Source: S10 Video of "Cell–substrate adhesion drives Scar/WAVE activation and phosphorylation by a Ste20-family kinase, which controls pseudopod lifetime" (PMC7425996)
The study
The authors examine phosphorylation of Scar/WAVE, a protein complex that drives actin-based protrusions (pseudopods and lamellipods) through the Arp2/3 complex, in Dictyostelium and mammalian cells. They ask what controls this phosphorylation and what it does to protrusions and migration.

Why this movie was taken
SepA is a Ste20-family kinase that the authors considered as a candidate for acting on Scar. The movie compares living Dictyostelium discoideum cells, wild type (WT, left panel) and a mutant lacking sepA (sepA-, right panel), migrating under agarose up a folate gradient; folate is a chemoattractant for growing cells. The direction of the gradient is not marked. Imaging is differential interference contrast (DIC), so there is no fluorescent marker and grey levels show cell shape and relief. One frame every 3 s, 80 frames, printed clock 00:00 to 03:57 (min:s). Scale bar 10 µm.

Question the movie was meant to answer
How do the pseudopods of cells with and without sepA compare in shape, size, lifetime and how often they form?

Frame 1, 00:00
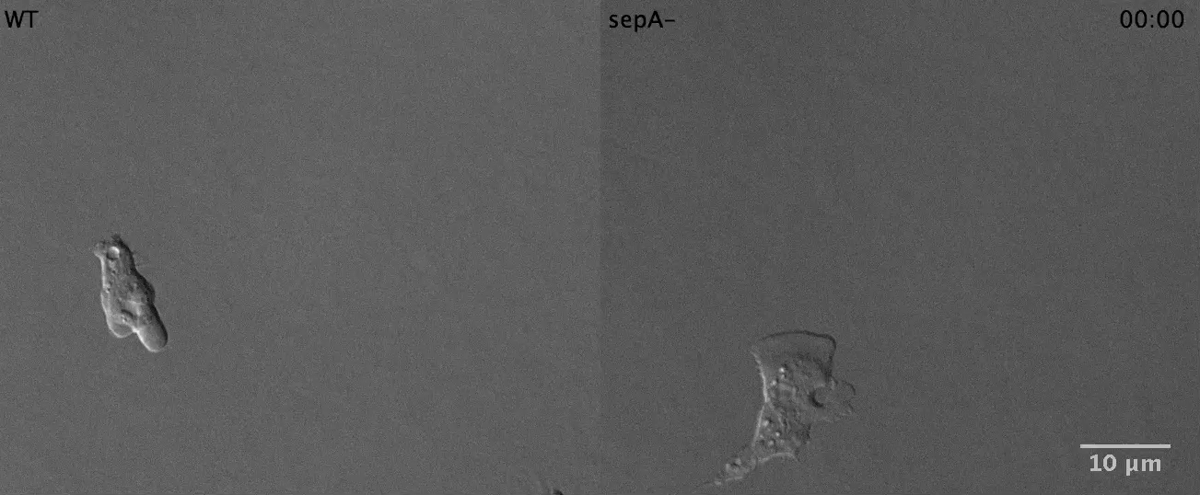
A migrating Dictyostelium cell moves by repeatedly building actin-filled pseudopods. At the membrane, active Rac switches on the Scar/WAVE complex, which drives Arp2/3 to nucleate branched actin that pushes the edge outward, while myosin II contracts the rear. Scar is also phosphorylated, and such changes could tune how long each burst of actin assembly lasts. Folate receptors bias where protrusions form or survive, and the agarose overlay flattens the cells and makes them push against resistance. Removing SepA asks whether this kinase, directly or through other pathways, shapes that cycle.

At the start, the wild-type cell is compact and elongated, about 14 µm long. It has two blunt, smooth lobes side by side at one end, each only about 3 µm wide and free of granules, as expected where dense actin excludes organelles. Its opposite end holds a vacuole and fine spikes, probably retraction fibres, so this is likely the rear. The sepA- cell instead spreads a thin fan about 9 µm wide ahead of its vesicle-filled body, with a smaller ruffled protrusion on one flank and a long tapering tail. It looks polarized, with one broad, lamellipod-like front. One frame of one cell per genotype cannot yet show lifetime, frequency or a sepA effect.

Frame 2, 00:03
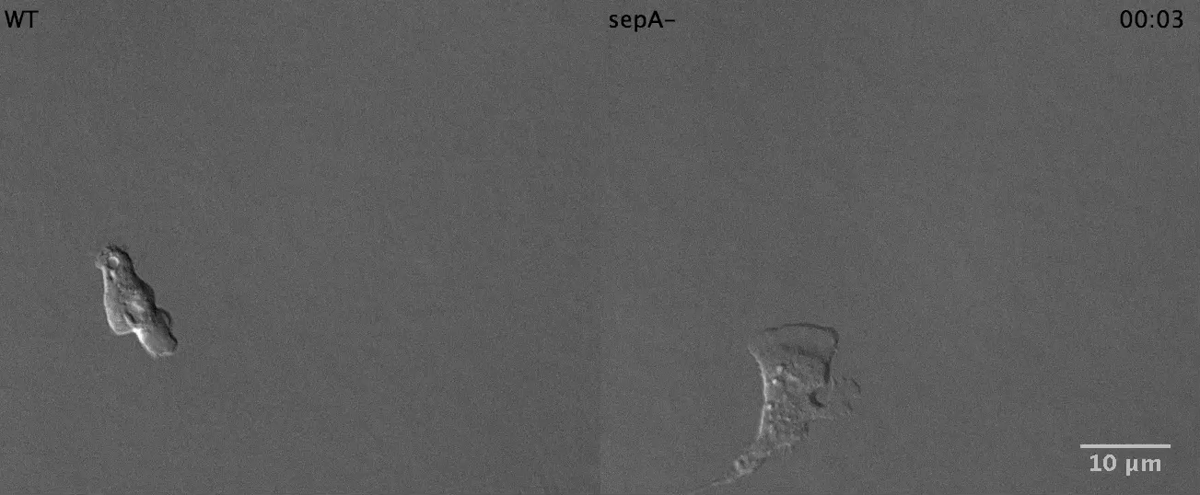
Both cells are pushing out actin-rich fronts while pulling in their rears, so protrusion and contraction are running together in each. In the wild-type cell, one of the two front lobes extends by about 1 µm while its neighbour hardly moves, and a small new bulge appears on the flank just behind the advancing lobe. The vacuole-bearing end moves forward by a similar distance, which supports calling it the rear. The lobes may be competing for active Rac and Scar, or the stalled one may simply have lost its Arp2/3 activity.

The sepA- cell's broad fan advances by slightly under 1 µm along most of its width, suggesting that actin assembly is spread across the edge. Its flank protrusion also extends slightly, so the main front does not suppress it. The tail narrows and trails a fine thread, probably because myosin II squeezes cytoplasm forward while an adhesion still holds. Without sepA, the cell can still protrude and retract at a wild-type-like rate over these 3 s.

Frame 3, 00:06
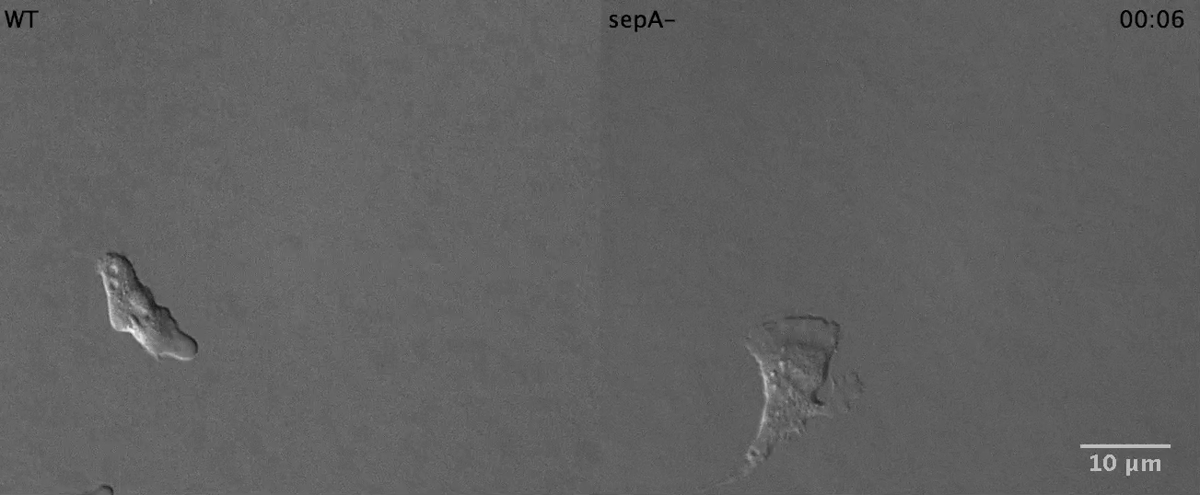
The wild-type cell has concentrated its protrusion into one corner of the leading lobe. A smooth, granule-free tip about 2-3 µm wide shoots out roughly 2 µm, about twice the previous step, and veers to the side on which the flank bulge had appeared. That bulge is now only a shoulder, while the second lobe makes no headway, which fits the idea that one site captures most of the Scar and Arp2/3 activity. A pressure-driven bleb is also possible, since blebs are common under agarose and are equally smooth and fast; DIC cannot show the actin that would decide. The rear follows by less than 1 µm, so the cell lengthens.

The sepA- cell keeps its fan about 9 µm wide and again advances it by just under 1 µm, suggesting sustained, distributed actin assembly. Its flank protrusion persists with little growth. The tail shortens but still trails a thread, consistent with contraction against a lingering adhesion.

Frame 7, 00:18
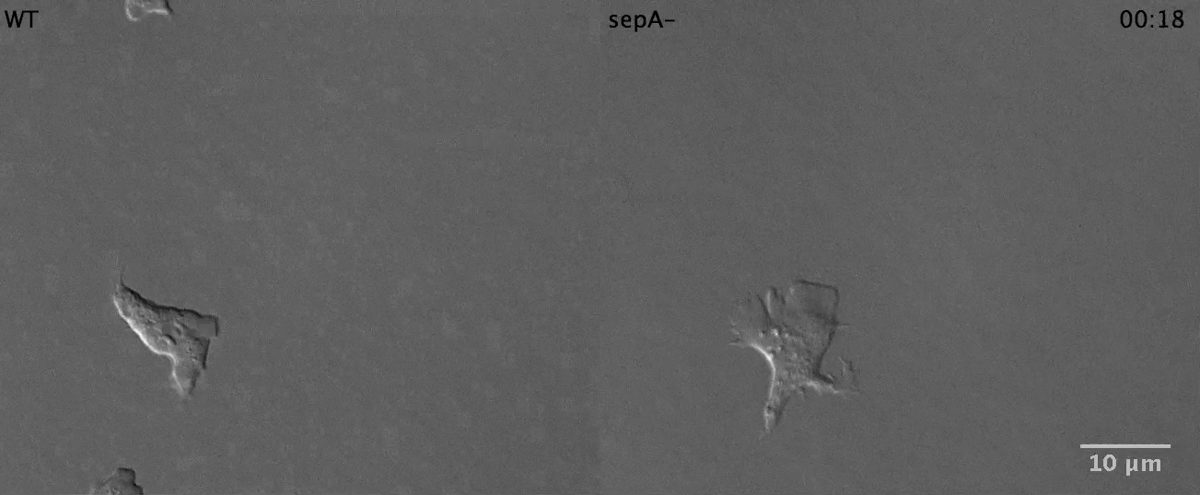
Both cells are now splitting their fronts, so several sites of actin assembly compete within one cell. In the wild-type cell, the leading lobe curls to one side and keeps extending over several frames, which fits actin-driven growth better than a single bleb, though blebs could still contribute. By 00:15 a smooth bulge swells on the opposite side of the front. By 00:18 it is a blunt, granule-free projection roughly at right angles to the first lobe, which has narrowed and turned ragged, perhaps as its Scar activity fades. The original second lobe has been absorbed, and the rear moves up about 3 µm, tapering to a retraction fibre.

The sepA- fan still advances about 1 µm per 3 s, but clefts now divide it into a broad lobe and narrower ones, probably where assembly locally failed. A ruffled protrusion spreads on one flank while the older, opposite one thins. The tail retracts about 4 µm, so contraction works without SepA. Front splitting occurs in both cells and cannot yet be credited to sepA loss.

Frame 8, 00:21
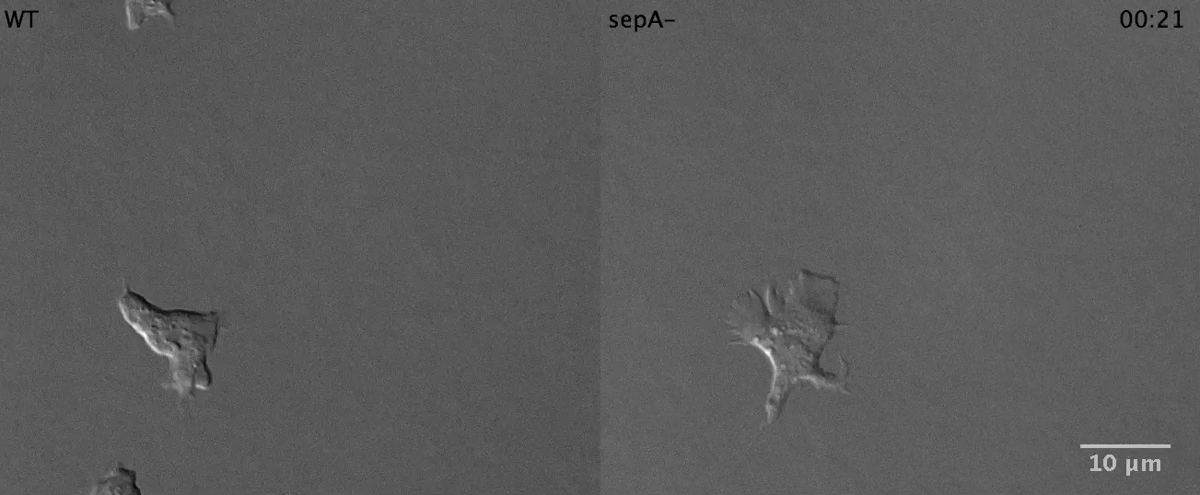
The wild-type cell is redistributing actin assembly among short-lived sites rather than committing to one front. Its newest blunt pseudopod stops lengthening but broadens from about 2 to 4 µm, filling the notch beneath it. This suggests that Scar and Arp2/3 activity has spread sideways along the membrane. The older lobe makes no headway and flattens into a ragged edge, consistent with fading actin assembly there. Yet a smooth knob under 2 µm wide has appeared on its flank within 3 s, either a small new pseudopod or a bleb; DIC cannot decide. The rear creeps forward by slightly under 1 µm.

The sepA- cell's main lobe still advances by about 1 µm. The clefts persist, the ruffled flank holds its spread, and the thinning protrusion on the opposite side draws in slightly as the tail shortens. Without SepA, the cell can therefore extend some protrusions while withdrawing others. So far its main front has lasted longer than any wild-type lobe, but this is only one cell over 21 s.

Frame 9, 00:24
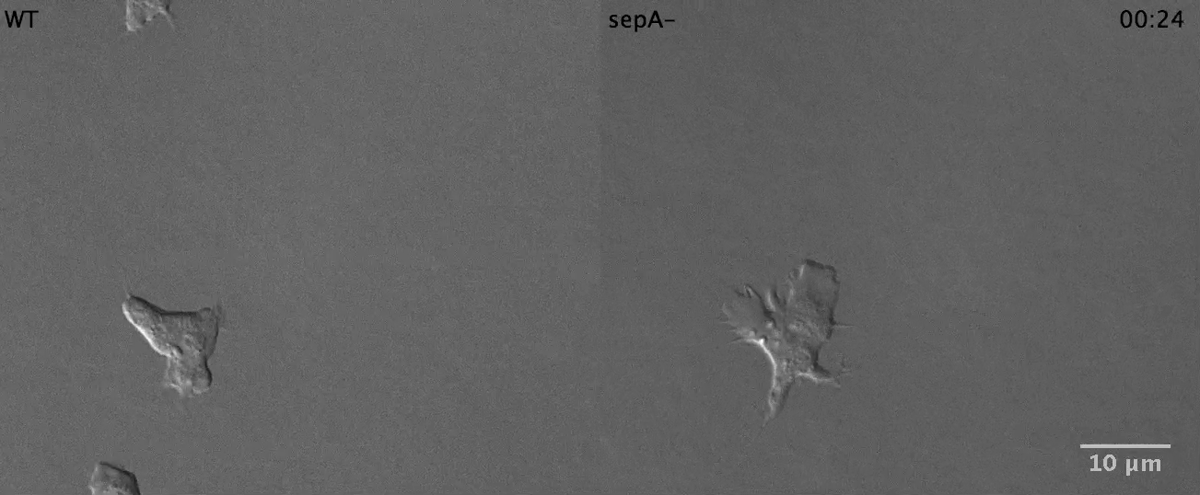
The wild-type cell now keeps two fronts going while its rear comes up behind them, so neither front commits. The rear, still marked by its retraction fibre, draws in by about 1 µm and rounds up, as expected from myosin II contraction and cortical tension. The newest pseudopod stops advancing and its edge turns ragged, but at the corner farthest from the older lobe a smooth cap about 1 µm across swells slightly. This could be weak renewed actin assembly or a tiny bleb. Faint threads beyond that edge are probably retraction fibres or thin actin spikes. The older lobe holds its ground, and the knob on its flank merges into a rounded end.

The sepA- cell keeps feeding its main lobe, which advances about 1.2 µm and rounds into a smooth, roughly 4 µm-wide pseudopod. The ruffled flank also creeps out, by about 0.6 µm, while the opposite protrusion shrinks onto fine threads and the tail shortens by under 1 µm. Protrusion is strongest in the main lobe but not confined to it, and one cell cannot link this pattern to sepA loss.

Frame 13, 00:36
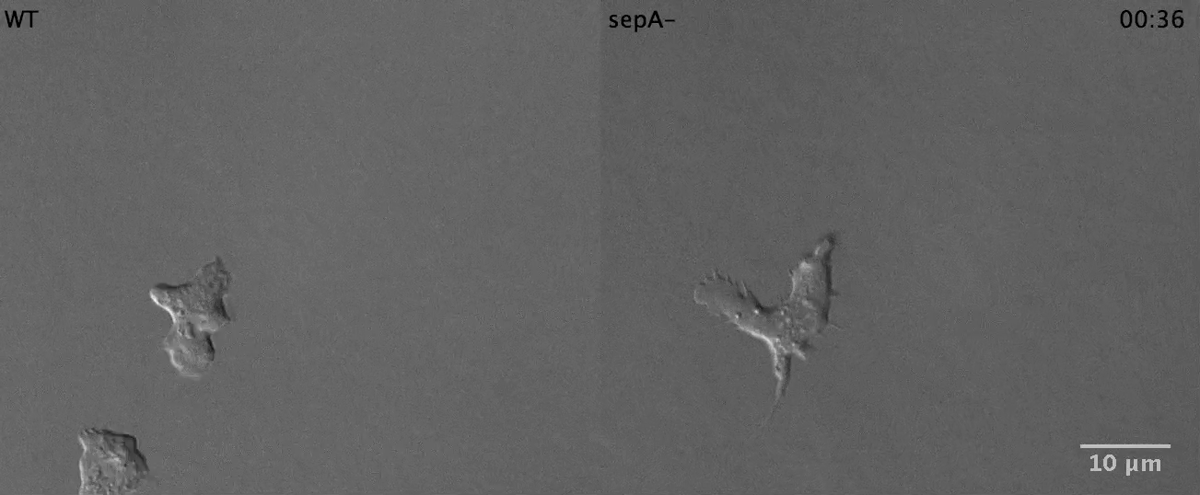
The wild-type cell drives both of its fronts at once while its rear is pulled in between them. The newer pseudopod's small cap grows over several frames into a ragged protrusion, gaining about 1.5 µm, so renewed Scar/Arp2/3 activity now fits better than a tiny bleb. The older lobe also pushes on by nearly 2 µm in the other direction and rounds up beyond a waist. The tapered rear follows steadily by almost 4 µm and loses its fibre, which suggests that contraction continues while the fronts compete. A smooth bulge appears between the two fronts within 3 s, then becomes angular; it could be a bleb or a pseudopod. The wild-type field jumps almost 4 µm between 00:33 and 00:36, neighbours included, so that displacement is not migration.

The sepA- cell becomes two-armed. Its main lobe gains almost 3 µm but narrows to a tapered tip and stalls by 00:36, while the ruffled flank extends steadily by about 3.5 µm. The intervening lobe and opposite protrusion retract, and the tail thins but stays anchored. Without SepA, two fronts can still compete within one cell.

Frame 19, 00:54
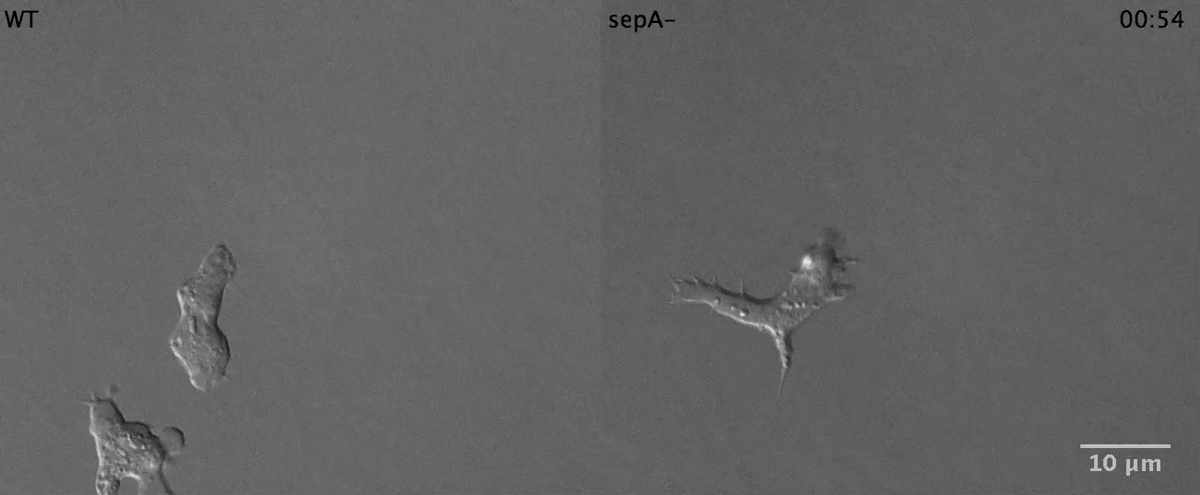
The wild-type cell becomes two-ended: its newer pseudopod and its first lobe now pull along one axis, and the old rear is drawn into the side between them. The rear corner moves in by about 3.5 µm and the flank bulge is absorbed, as if cortical tension removes the sides while the two ends persist. The first lobe broadens and pushes away from the waist by roughly 2.5 µm, ending in a smooth, granule-poor tip. Scar/Arp2/3 activity may drive it, or cytoplasm squeezed through the waist may be inflating it. The newer pseudopod gains under 1 µm and stalls; the whole field shifts by almost 1 µm between 00:36 and 00:39, so that step is not protrusion. A wild-type neighbour throws out a smooth, nearly spherical bulge within 3 s at 00:39, which is pointed by 00:42, and another by 00:54. Each could be a bleb.

The sepA- cell's flank arm extends about 2.5 µm by 00:48, then stalls, thinner and spiny. Its other arm shortens into a thick, partly out-of-focus mound with spikes, perhaps rounding up or lifting. The tail barely shortens, so opposing arms and persistent anchorage probably limit net migration. Neither genotype commits to one front here.

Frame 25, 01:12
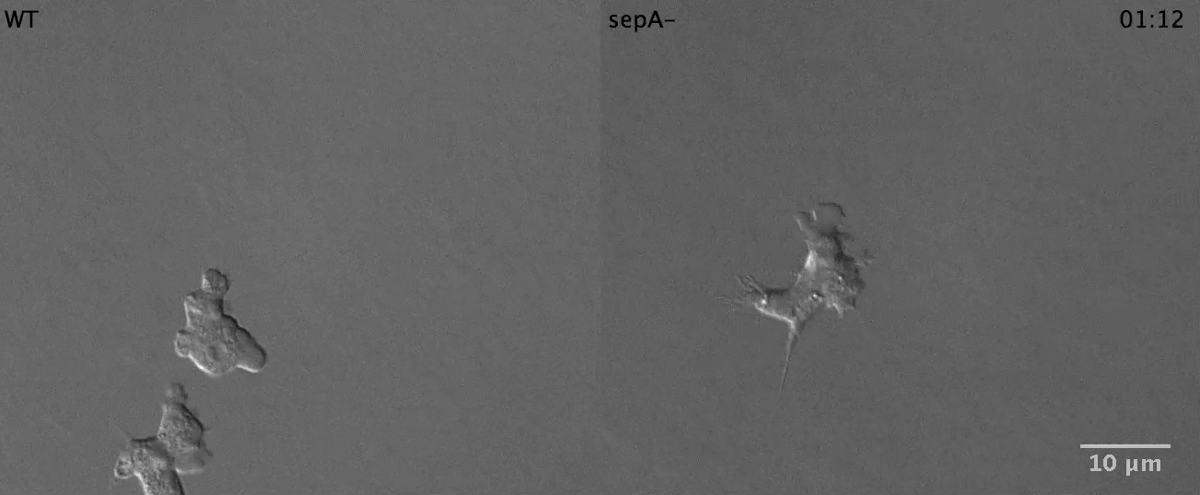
Both cells resolve a competition between opposing ends, and in each the arm that had stalled loses. The wild-type cell's newer pseudopod holds until about 01:06, then draws back by about 2.5 µm into a pinched knob, probably under cortical tension. The first lobe widens sideways: a blunt bulge appears on its flank within 3 s at 01:00, and by 01:09 two smooth, rounded bulges fill the waist above it. One side then extends about 2 µm more as a blunt lobe. Their speed and roundness allow blebs, with contraction driving cytoplasm into weak cortex, though Scar/Arp2/3 may also contribute. The neighbour's spherical bulge does not simply retract: it lengthens, becomes angular and fills with granules, so it either became or was a pseudopod.

The sepA- cell steadily withdraws its stalled flank arm by roughly 7 µm, leaving fine spikes, while the opposite mound spreads a thin, ruffled front from about 01:03. That mound was therefore not abandoned. Its tail thins but remains anchored, so SepA is not needed to retract one arm and rebuild another.

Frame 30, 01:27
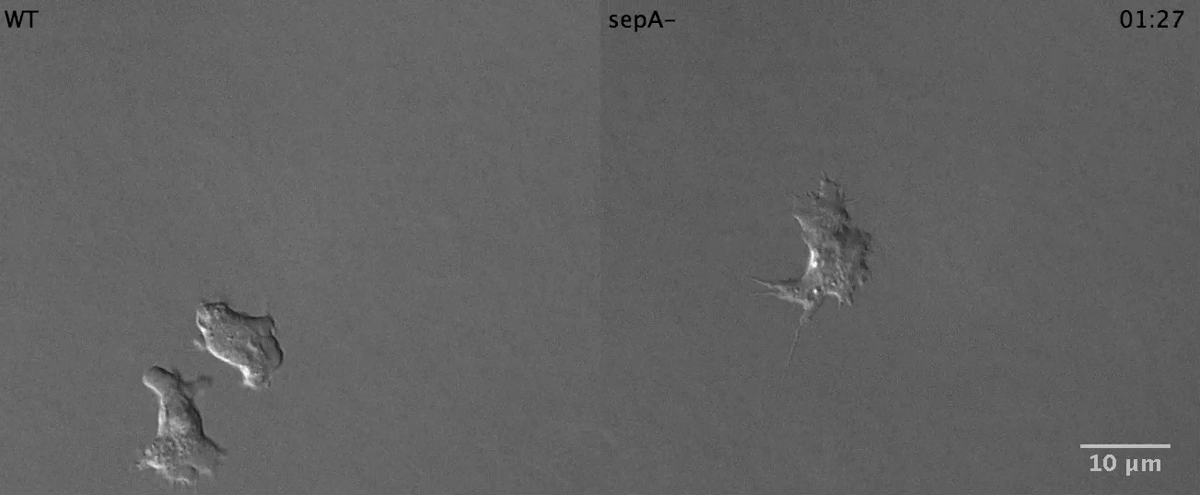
The wild-type cell ends its two-ended contest by drawing its old lobe into the body and building a broader front along one flank. The pinched knob shrinks steadily and is almost gone by 01:24. Meanwhile the concave flank between it and the blunt lobe fills in over several frames and becomes convex by 01:24. That gradual, ragged advance fits Scar/Arp2/3-driven growth better than blebbing. The blunt lobe peaks at about 01:15 and dwindles to a narrow stub. The small round bulge opposite never enlarges and collapses to a spike by 01:27, as a healing bleb might. A wild-type neighbour pushes out a smooth, round-tipped lobe within 3 s, possibly a bleb, beside a thinner protrusion.

The sepA- cell extends its front by almost 3 µm until 01:21, then stalls as it narrows and becomes spiny. Its losing arm withdraws to a few spikes, and its tail shortens by about 3-4 µm to a thread, so the anchorage is probably yielding. Loss of SepA prevents neither front stalling nor retraction.

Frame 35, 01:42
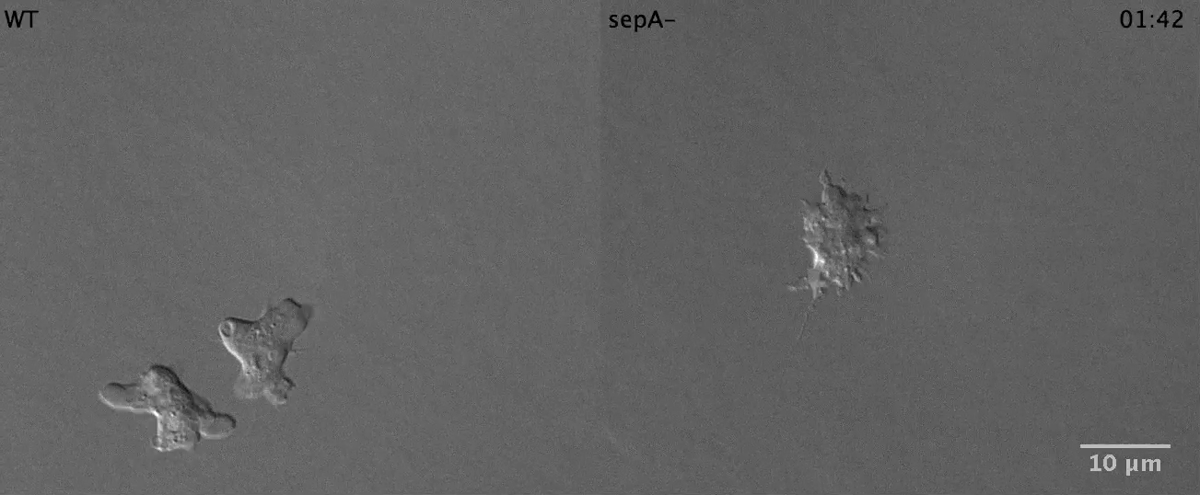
The wild-type cell abandons its broad flank front for a discrete pseudopod at an adjacent corner. A thin, curved lobe appears there within 3 s, changes little until 01:36, then swells and fills with granules, reaching about 4 µm by 01:42. It may begin as a bleb or thin sheet and become a route for cytoplasm, perhaps with Scar/Arp2/3 activity sustaining it. The flank front shrinks to a spike, while the narrow stub I had called dwindling bulges again and splits in two. The wild-type neighbour replaces its ragged old lobe with a smooth arm that grows to about 5 µm after 01:36, then adds an opposite lobe within 3 s, fast enough for a bleb.

The sepA- cell instead rounds up but keeps moving. It withdraws its losing arm to a small ragged foot, and its tail thread shortens yet still trails by about 4 µm. One side creeps out almost 2 µm through many short, spiky projections, none of which becomes dominant, and the cell body shifts about 2 µm with them. Its protrusive activity is probably dispersed, but whether sepA loss causes that remains unknown from one cell.

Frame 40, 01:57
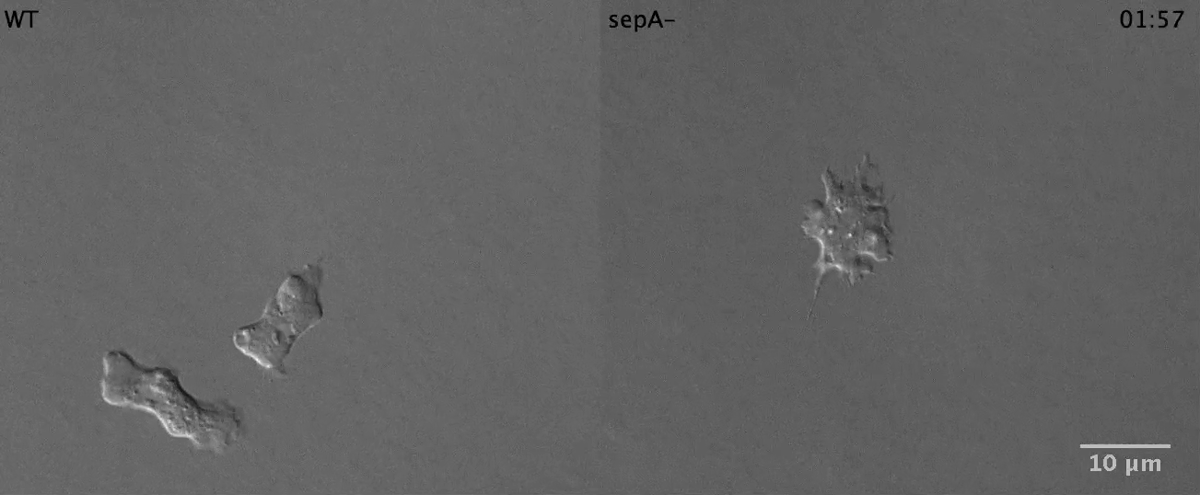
Both wild-type cells are consolidating scattered protrusions into fewer, broader fronts. The cell with the vacuole backs its corner pseudopod: a small round knob appears at the tip by 01:48, and by 01:51 the site is one smooth lobe. A thin cap beyond it at 01:54 shrinks to threads by 01:57, so that last push was not sustained. Its forked stub retracts steadily by about 3 µm into a spike, probably under myosin II tension, so the cell swings toward the corner pseudopod and gains several µm. The neighbour absorbs its central block, while its smooth arm widens abruptly into a squared front about 6 µm across. Its rapid opposite lobe turns ragged and broad by 01:51, suggesting that Scar/Arp2/3 activity took over there even if it began as a bleb.

The sepA- cell, though rounded, still moves about 2 µm in these 15 s, close to its own average pace. It draws its ragged foot into a single thread and extends slender spikes about 2 µm from the opposite edge, without merging them into a broad front. Its protrusive activity still looks dispersed, so many small protrusions can carry the cell forward; its earlier fan shows it can also build a broad front without SepA.

